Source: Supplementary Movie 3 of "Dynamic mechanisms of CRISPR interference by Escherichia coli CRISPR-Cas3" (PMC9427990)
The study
The authors rebuild the type I CRISPR-Cas3 system from purified E. coli proteins and study how it acts on DNA, using cleavage assays, binding measurements and high-speed atomic force microscopy (hs-AFM).

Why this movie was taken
To watch single molecules in buffer without ATP. EcoCascade/crRNA was placed with a linear dsDNA (645 bp in the text, 674 bp in a legend) carrying one target site, then EcoCas3 was added. No cells, no fluorescence: colour is height, brighter is taller (printed scale 0-13 nm). Fig. 4e, which cites this movie, gives 0.2 s per frame and scan areas of 150 x 150 nm, then 100 x 100 nm. The text also cites Movies 3 and 4 for samples where strong tip force was used to remove protein from DNA. Unsure: whether and when force is applied here, which mica coating was used, and whether the printed clock restarts between clips.

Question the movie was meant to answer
What happens to the DNA and the bound protein over time, and does the DNA look different where protein was bound?

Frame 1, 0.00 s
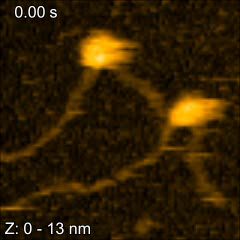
E. coli Cascade is a multi-subunit protein complex that carries a guide crRNA. It recognises a short PAM, opens the adjacent duplex and pairs the crRNA with the target strand, displacing the other strand as an R-loop. From other work, this recruits Cas3, whose HD nuclease nicks the displaced strand; its helicase then needs ATP to reel in and unwind DNA. Without ATP, the expected end point is a local nick at the target rather than processive degradation, and the movie asks whether the DNA there ends up altered.

At the start, proteins occupy the DNA at two places. Two bodies stand far above the thin, low duplex, and DNA emerges from each as two arms. The arms of the upper complex leave at a sharp angle, consistent with the bending known for Cascade-bound targets, though surface adsorption could contribute. One of them runs to the neighbouring body. With one target per DNA, these are probably two molecules touching or crossing, but the path there is unresolved. The ragged side of each body may reflect mobile protein or tip drag. Height alone cannot show whether Cas3 has joined Cascade, and the covered DNA hides any R-loop or nick. No break is evident in the exposed arms.

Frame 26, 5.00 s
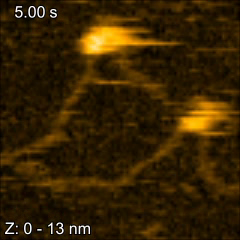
Both protein bodies stay on their DNA for the full 5 s, as expected if Cascade is held by crRNA pairing in an R-loop, which from other work is long-lived and needs no ATP. The height images cannot confirm the R-loop or show whether Cas3 is present. The bodies wobble and their ragged edges lengthen and shorten from scan to scan without a steady trend, so I see no progressive loosening or protein loss.

The DNA moves more. The long arm of the lower complex swings toward the upper complex's outer arm early on, then stays close to that path, probably through thermal motion on weakly attaching mica, with some push from the tip. The upper complex keeps its sharp bend. Neither complex visibly reels in DNA, consistent with an idle helicase, though arms leaving the field prevent a full length measurement. No lasting break appears; a single-strand nick under the protein would leave the duplex joined and go unseen.

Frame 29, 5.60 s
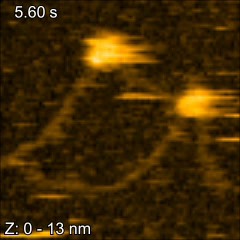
The two DNA-bound proteins move closer together, and neither lets go. At 5.0 s the lower complex had swung outward, about 75-80 nm from the upper one (150 nm scan assumed); within 0.2 s it returns by about 10 nm, and by 5.60 s the centres are roughly 63 nm apart. That is only about 5 nm closer than in the first seconds, so most of the step is recovery from a brief excursion. The upper complex drifts slightly toward the lower one. The long arm of the lower complex follows and relaxes into a smoother curve, as a flexible duplex weakly held on mica would.

A quick step followed by a pause fits thermal motion or a tip push better than steady helicase reeling, which would need ATP. Sliding along DNA cannot be excluded while the contacts are hidden.

The visible DNA adds up to more than the roughly 220-230 nm of one 645-674 bp duplex, supporting two molecules. Their long arms now meet at the field edge, where touching and crossing look alike. The connecting DNA is faint and streaked but not clearly broken.

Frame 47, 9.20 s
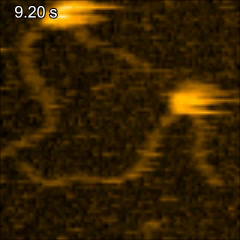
The upper complex is carried away from the lower one and takes its DNA along, so the two now look like separate molecules. At 6.6 s the body shifts about 30 nm toward the lower complex, then jumps back almost 70 nm between 7.2 and 7.4 s (150 nm scan assumed) and settles near the field edge. This abrupt reversal fits a tip push or brief surface release, not helicase reeling without ATP.

The former connecting strand stays with the upper complex, and from 7.6 s no strand reaches the lower body from it. Its roughly 50 nm length has barely changed, so it was probably the upper molecule's short arm resting against its neighbour, although breakage or an unresolved stretch remains possible. The broken look at 7.4 s probably comes from movement during the scan, since the upper long arm is soon continuous again, now S-shaped.

Each complex now shows a short arm of about 45-50 nm and a longer one, as expected for one off-centre target per DNA. Both proteins stay bound, so the target remains hidden.

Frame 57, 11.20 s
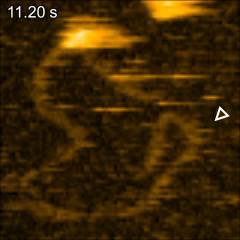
The lower complex loses its protein in a single step, exposing the target on a DNA that still looks joined. Its hold changes about a second earlier. At 10.0 s one scan shows two tall bodies about 27 nm apart on this DNA, probably one complex caught before and after a jump, although a brief split cannot be excluded. By 10.2 s the body is single again, taller and drawn out, and the short arm has flipped across to the inner side of the long arm. The body is present at 10.6 s and gone at 10.8 s with no smaller remnant, so Cascade and any Cas3 probably left together. Because the R-loop normally locks Cascade onto its target (PMC7074321), removal by the tip is likelier than spontaneous release, though neither is proven. The tall object at the field edge appeared before the loss, so it is probably not the released protein.

The bare duplex then keeps a tight, hairpin-like turn near the former binding site. A nick or still-unpaired strands could make such a hinge, but the surface may simply be holding the earlier shape. No double-strand break is evident. The upper complex keeps its protein.

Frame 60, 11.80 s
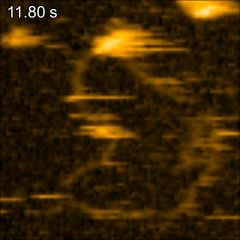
The exposed target still folds back on itself about 1 s after the protein left, and its two limbs draw closer instead of springing open. At 11.2 s they enclose an open loop, but by 11.6 s the outer corner has smoothed out and they lie nearly parallel, roughly 20 nm or less apart. Intact duplex, with a persistence length near 50 nm, resists so tight a turn, and because the limbs moved, the shape is not simply frozen. This modestly strengthens the case for a flexible hinge, such as a nick or unpaired strands, although the mica or tip could still pin the fold. The turn blurs at 11.8 s, so continuity there is uncertain.

The upper complex keeps its protein. Its roughly 20 nm displacement is shared by the neighbouring DNA and edge object, so it is mostly drift. Drift probably also brings another tall body into view, with no evidence that it is the released protein. At 11.8 s a raised patch appears on the upper complex's long arm: perhaps passing protein or DNA lifting, but one scan cannot show binding.

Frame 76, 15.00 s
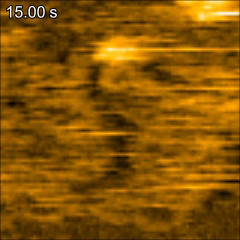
The bare target opens and closes like a hinge. Its two limbs lie almost parallel until 13.2 s, then within one scan the short limb swings out, reaching about 115° by 13.4 s, and it stays bent there through 14.6 s, with the corner roughly 35-45 nm from the short end (150 nm scan assumed). Because the fold reopened, the mica was not holding it permanently shut, and the traceable turn argues against a double-strand break. A nick or unpaired strands could provide this flexibility, but the same DNA also bends to about 115° some 55 nm further along its long limb, and the upper molecule's protein-free long arm forms a sharp corner. Surface pinning or tip drag can therefore bend duplex too, and the angle alone is not proof.

The short limb meets the upper complex's short arm at 13.8-14.0 s and is separate by 14.4 s, so this is probably a passing contact. By 14.8 s only its inner 20 nm or less can be traced; the rest may have lifted or moved too fast to follow. The earlier raised patch is gone by 12.4 s, which argues against stable protein binding.

At 15.0 s the upper protein persists, but contrast collapses and the DNA becomes untraceable. A change in tip contact or force is likelier than DNA degradation.

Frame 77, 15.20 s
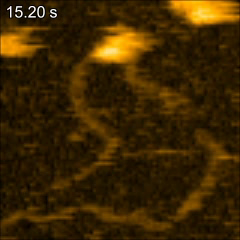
The DNA survived the moment of lost contrast. By 15.2 s, one scan later, both molecules are traceable again, which supports a brief change in tip contact or force over degradation, since cut and degraded DNA would not reappear in place. The upper complex keeps its protein and both arms, so if the tip did press harder, that was not enough to strip it.

The bare DNA still bends at its former target, at roughly 105-120°, so the hinge remains open. Only about 20 nm of the short limb can be traced beyond it, as at 14.8 s. Because the limb was already shortened before contrast was lost, its outer part has probably lifted or moved during scanning and was not cut by the disturbance.

A second bend of about 130° lies some 55 nm further along the long limb, where no protein was seen, with a faint gap of about 5 nm. The gap could be a low stretch or a break, but one scan cannot distinguish these from poor tracking. Bending away from the target keeps the angle alone weak evidence of Cas3 damage.

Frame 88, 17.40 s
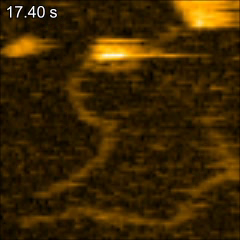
The former target opens out and then folds again, and the DNA looks intact there. From 15.4 to 16.8 s the turn widens from about 115° to 135-150°, almost a smooth arc at 16.4 s; by 17.2-17.4 s it has closed to roughly 90°. The corner lies about 30-45 nm from the short end (150 nm scan assumed), as expected from the arm lengths beside the bound protein. Movement both ways shows that the surface was not simply holding one shape and fits a flexible site such as a nick or unpaired stretch. Contact with the other molecule or the tip could also have moved the limb. A second bend, some 50-55 nm further along, stays at about 125-140° and is traced continuously in most scans, so the faint gap at 15.2 s was probably poor tracking.

The upper complex's short arm lines up with this limb at 15.4-15.6 s, separates at 16.0 s and lines up again at 16.2 and 16.8 s, indicating repeated contact, not joining. At 17.0 s one scan shows the arm on its usual path and also a strand toward the edge object; by 17.4 s only the latter remains. The arm probably swung across during that scan and lost its contact with the bare DNA, though other DNA could explain the strand. The upper protein persists, streaked and uneven.

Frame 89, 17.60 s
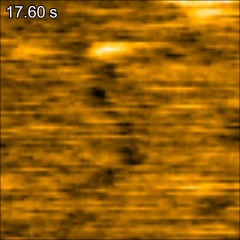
The upper complex keeps its protein while the recording briefly loses the DNA. As at 15.0 s, the surface signal jumps within one 0.2 s frame and the duplexes nearly vanish, too fast and too widespread for nuclease action or DNA degradation. The DNA has probably not gone: a broken row of low patches runs beside the upper complex's long arm, repeating its curve, as expected if the tip rides over DNA and then overshoots. The patches near the bare DNA are too scattered to say whether its former target is intact.

The upper body stands out less against the raised background and looks more compact. Compression of a soft protein, partial loss or altered contrast could each explain this. A brief increase in tip force is possible, since the study used strong force to strip protein, but no force is marked here. In the companion movie where strong force is labelled, the DNA fades without such a jump of the whole surface. A momentary loss of tip control is therefore at least as likely as a deliberate force pulse.

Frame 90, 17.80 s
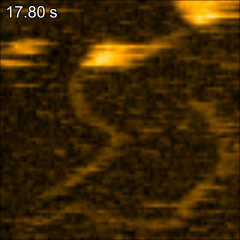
The upper complex has come through the second contrast collapse with its protein still bound. This normal scan shows a tall body on the same DNA, so the compact look at 17.60 s was mostly compression or altered contrast, although loss of one subunit, or of Cas3 alone, would be hard to see. If the tip did press harder, Cascade's grip withstood it, as a stable R-loop would predict. The body is still skewed and streaked, so it may be mobile or dragged.

Its long arm reappears with the curve marked by the low patches, offset by roughly 15 nm (150 nm scan assumed), confirming that the DNA had not gone. A strand of roughly 45 nm runs from the protein toward the edge object. Its length matches the short arm, which supports the view that this arm has swung across.

The bare DNA is also traceable, with no clear break. Its former target now forms a rounded turn, roughly 110-130° between the limbs and more open than at 17.40 s, while the second bend further along the long limb stays near 130°. A nick would remain invisible.

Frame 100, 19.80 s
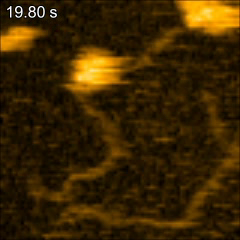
The upper Cascade complex stays bound and settles back into a rounder body, which argues against progressive loosening. Signal over the protein and its short arm is streaked at 18.4 s, and at 18.6 s contrast collapses over roughly the lower half of the scan, with low patches beside the DNA as in the two earlier episodes. Both molecules are traceable again by 18.8 s, so this third, partial disturbance removed neither protein nor DNA. Afterwards the body shifts roughly 10-15 nm (150 nm scan assumed). The short arm is clear again, still reaching toward the edge object.

The long arm straightens beside the protein and kinks near its far end. The protein-to-corner stretch shortens, but more DNA shows beyond the corner, leaving roughly 120 nm visible in total. The duplex is therefore rearranging, with no sign of helicase reeling.

The bare DNA keeps flexing at its former target: about 95° at 18.2 s, 110° at 18.8-19.2 s, wider at 19.6 s and about 105° at 19.8 s, always traceable. The second bend, 50-55 nm further along, varies less, at 122-133°. A local weak site would behave this way, but sharp corners in the upper long arm mean bending alone still cannot reveal a nick.

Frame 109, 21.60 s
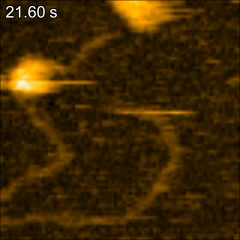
The DNA relaxes during this interval, while the upper protein stays bound. The hooked far end of the upper complex's long arm unfolds between 20.0 and 20.4 s and lies straighter by 21.0 s, so the hook was probably a temporary surface hold. On the bare DNA, the former target opens from about 105° to 145° by 20.4 s, closes to 115-120° at 20.6-21.0 s and relaxes to about 130° by 21.6 s. The outer part of the short limb meanwhile curls toward the upper complex, so the bend is shared with a second point about 20 nm from the free end. No clear break appears.

Repeated opening and closing slightly favours a flexible target, such as a nick. However, the outer limb also bends to about 110° and the upper long arm keeps a near right-angle corner well away from its protein, so pinning remains possible. The second bend on the long limb stays at about 125-135° throughout.

Brief streaks at the short limb probably reflect tip drag or a passing molecule. The final displacement of roughly 40 nm (150 nm scan assumed) is shared by both molecules and the edge object, so it is drift or recentring.

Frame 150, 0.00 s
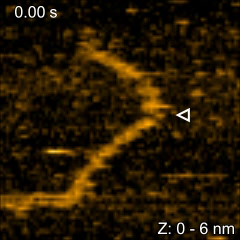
The bare DNA folds again at the corner the authors now mark, presumably the former Cascade-Cas3 site. That corner relaxes to a smooth arc, above 150°, at 22.0 and 22.4 s, bends to about 115° at 22.8 and 24.4 s, and is near 120° at 25.00 s. At 0.00 s of the zoomed clip, whose clock restarts, it is about 100°. The last wide scan is held still before the zoom, so the true time between clips is unknown. This recurrence supports a flexible site such as a nick or unpaired strands, although surface pinning remains possible, and the outer part of the short limb also bends, about 15-20 nm from its end, until 23.2 s.

The mark lies roughly 40 nm from the short free end (100 nm scan), close to the short arm seen beside bound protein, so it fits the former binding site. A second, obtuse bend lies some 50 nm further along.

At the mark the duplex is low over about 3-4 nm, but another dim stretch lies nearby, so one scan cannot establish damage. The limbs stay together, which argues against, but does not exclude, a double-strand break. The upper complex has drifted out of view; its protein loss cannot be inferred.

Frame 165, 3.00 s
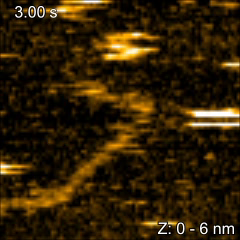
The presumed target unfolds almost completely and then folds again, with its two limbs joined. A continuous turn of about 80-90° at 1.4 s suggests that the low stretch at 0.00 s was poor tracking or brief motion, not a double-strand break. By 2.2-2.4 s the short limb has swung outward until it nearly continues the line of the long limb, with no bend tighter than about 145° along the visible DNA. By 2.8 s it lies folded back again at roughly 70-75°. The 2.6 s scan catches the return: it shows a limb pointing outward for about 30 nm, where the opened limb lay at 2.4 s, and also the folded limb. The scan builds from the far end of the field toward the short limb, so the outward limb was recorded first.

Swinging from a sharp fold to nearly straight and back within about a second fits a hinge, probably a Cas3 nick or unpaired strands, better than a fixed kink or permanent pinning, although the tip may have driven the swing: strong streaks cross the short limb at 2.0 s. A second bend about 30 nm along the long limb at 1.0-1.4 s relaxes by 2.2 s, so intact duplex also bends temporarily. At 3.00 s the fold is about 60-80°, its join is faint and continuity there is uncertain. Tall, brief streaks show no stable protein rebinding.

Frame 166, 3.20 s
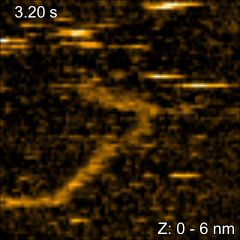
The bare DNA is still joined at the presumed target. Its two limbs can again be traced through the fold, so the faint join at 3.00 s was probably poor tracking or motion rather than a double-strand break. The fold stays tight, at about 60° between the limbs overall. It looks squarer at the corner itself, with a short stretch of 10 nm or so before the long limb straightens, so the bend may be spread over two flexible points. The small offset about 20 nm along the long limb is probably movement between scan lines.

A faint mark, roughly 20 nm long, projects past the corner but is hard to separate from the streaks in this scan. Because the whole short limb lay in this direction at 2.4-2.6 s, a brief outward swing or tip drag could explain it; a loose single strand freed by a Cas3 nick is possible but not needed. The long limb also sharpens to about 140° some 55 nm away, so surface contact can still bend undamaged duplex. The tall streaks change place, with no sign of protein rebinding.

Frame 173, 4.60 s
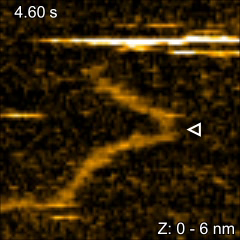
The bare DNA keeps flexing at the presumed target without coming apart. The fold is a blunt U at 3.4-3.6 s. The short limb then swings out, giving a more open, rounded turn by 3.8-4.2 s, and by 4.60 s the limbs have closed to about 45°. The authors' mark points at a roughly 9 nm stretch between two corners, about 40 nm from the short end. That supports my two-point reading: a nick beside unpaired strands could bend this way, although surface contacts remain possible. The continuous turn again argues against a double-strand break.

The long strand projecting past the corner at 3.20 s does not persist; only short stubs appear, which weakens my loose single-strand idea.

A tall body about 20 nm wide, probably free Cascade or Cas3, passes with its edge roughly 12 nm from the fold at 3.6 s, reaches the field edge at 3.8 s and is gone by 4.2 s. It shows no stable rebinding, and the fold outlasts it. The long limb's distant bend softens at 4.4 s and returns, so bending is not unique to the target.

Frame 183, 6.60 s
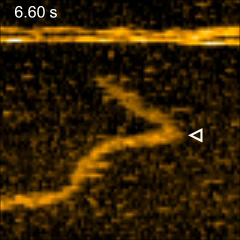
The bare DNA stays tightly folded at the presumed target through these 2 s, while the hinge keeps changing between a blunt and a sharp turn. The turn is blunt at 5.0 s, mostly one sharp apex at 5.2-5.8 s, blunt again with two corners at 6.4 s, and a single apex with roughly 50° between the limbs at 6.60 s. A short flexible stretch could take both forms, for example a Cas3 nick with a few unpaired nucleotides, but movement between scan lines could also blunt a single hinge. The limbs still meet at 6.60 s, so a double-strand break remains unlikely.

The rest of the molecule keeps moving around this fold. The short limb's free end hooks outward at 5.6 s and straightens again, while the long limb straightens at 5.2 s and becomes S-shaped by 6.60 s, probably through thermal motion with changing surface contacts. The fold outlasts these shapes, which favours local flexibility, though pinning could also hold it. No projecting strand persists, and the tall band beyond the free end at 6.60 s, probably tip disturbance or dragged material, shows no protein rebinding.

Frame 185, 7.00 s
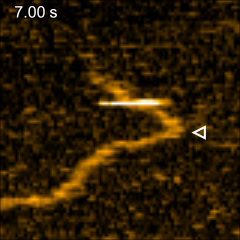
The bare DNA keeps its fold at the presumed target, but the turn changes form from scan to scan. At 6.8 s it is blunt, with two corners about 10 nm apart, and by 7.00 s it narrows again to one apex, with the limbs opened slightly to roughly 55-70°. This continues the switching seen over the previous two seconds. A short flexible stretch, perhaps a Cas3 nick with a few unpaired nucleotides beside it, could take either form, although surface contacts could too. The limbs stay joined, with no sign of a double-strand break.

The long limb's S-shape relaxes while the fold persists, as expected if duplex away from the target moves more stiffly and gradually. The tall band of 6.60 s is gone by 6.8 s. At 7.00 s a streak about 30 nm long crosses the short limb for only a scan line or two, probably a passing molecule or tip disturbance and not protein rebinding; DNA continues on both sides.

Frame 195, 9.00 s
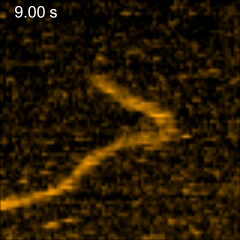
The presumed target stays flexible and joined, keeping the bare DNA folded at roughly 60-75° for most of these 2 s. The turn is rounded at 7.4 s, sharper through 8.4 s, and a blunt turn with two corners about 8 nm apart at 9.00 s. This repeated switching fits a short, soft stretch, perhaps a Cas3 nick with a few unpaired nucleotides, better than one fixed kink. The apex is faint at 8.4 s and diffuse at 9.00 s, as mobile or partly unpaired DNA might look, but the limbs still connect, so a double-strand break remains unlikely.

The long limb's distant bend, about 55-60 nm away, is present at 7.4 and 8.2-8.4 s, at 135-142°, and smooth by 9.00 s. That bend comes and goes while the target fold lasts, supporting a local weakness, though surface pinning could still hold the fold.

At 8.6 s tall streaks cross the far limb and touch the outside of the fold, probably loose protein or tip disturbance. Both are gone by 9.00 s with the DNA intact, so no protein has stably rebound.

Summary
E. coli Cascade uses its crRNA to pair with one DNA strand at the target, opening an R-loop. From other work, Cas3 then nicks the displaced strand, but needs ATP to translocate along and unwind DNA (PMC7074321). In the first clip, two tall protein bodies sit on DNA, each with a long and a short arm, probably on two molecules that separate by 7.6 s. Neither visibly reels in DNA. The lower complex is displaced at 10.0 s and loses its protein in one step between 10.6 and 10.8 s, probably pulled off by the tip. The exposed DNA stays joined but folds, opens and refolds about 30-45 nm from its short end, where the protein had been. The upper complex still carries protein after two full contrast collapses (15.0 and 17.6 s) and a partial one (18.6 s), which are brief disturbances of tip contact or force. In the zoomed clip, whose clock restarts, the short limb pivots around the site the authors mark. It opens almost straight at 2.2-2.4 s, folds again by 2.8 s, and stays mostly near 50-75° through 9.00 s, switching between blunt and sharp turns, with no stable protein rebinding.

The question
The movie answers this partly. Protein stays bound for seconds, then leaves one DNA in a single step, while the duplex remains joined. The DNA does look different where protein was bound: the target moves between parallel limbs (to 13.2 s), about 150° (16.4 and 22.0 s), 90° (17.4 s) and tight folds in the zoomed clip. A second bend, some 50-60 nm away on the same molecule, mostly stays at 105-150°. That supports a flexible site such as a Cas3 nick, without a double-strand break; faint joins at 0.00 and 3.00 s recovered in later scans. But height cannot resolve a nick or show that Cas3 was present. Protein-free stretches also bend (the long limb's second bend, the short limb's outer part, the upper long arm), the tip may drive some of the swings, and this movie contains no Cascade-only control.

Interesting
1. The hinge alternates between one apex and two corners 8-10 nm apart (4.60, 6.4-7.00, 9.00 s). This could mean a short gap or unpaired stretch, not just a nick. Confidence is low to moderate, since surface contacts or movement between scan lines could mimic it. Compare DNA with engineered nicks or gaps, DNA stripped of Cascade alone, and nuclease-dead Cas3.

2. One complex is lost without a visible remnant, while its neighbour persists through three contrast disturbances. R-loop completeness or Cas3 occupancy might set how firmly Cascade holds on. The difference is clear; its cause is a guess, because the tip may have loaded them unequally. Test with calibrated force ramps on full and partial R-loops, with and without labelled Cas3.

3. The target opens nearly straight at 2.2-2.4 s in the zoomed clip, yet soon returns to a fold below 90°. A free hinge should explore all angles, so something, perhaps surface attachment or an interaction between displaced strands, may favour the fold. The swing is clear; the preference rests on one molecule and is a guess. Measure hinge-angle distributions on many molecules, on different surfaces and at different tip forces, against nicked and gapped controls.

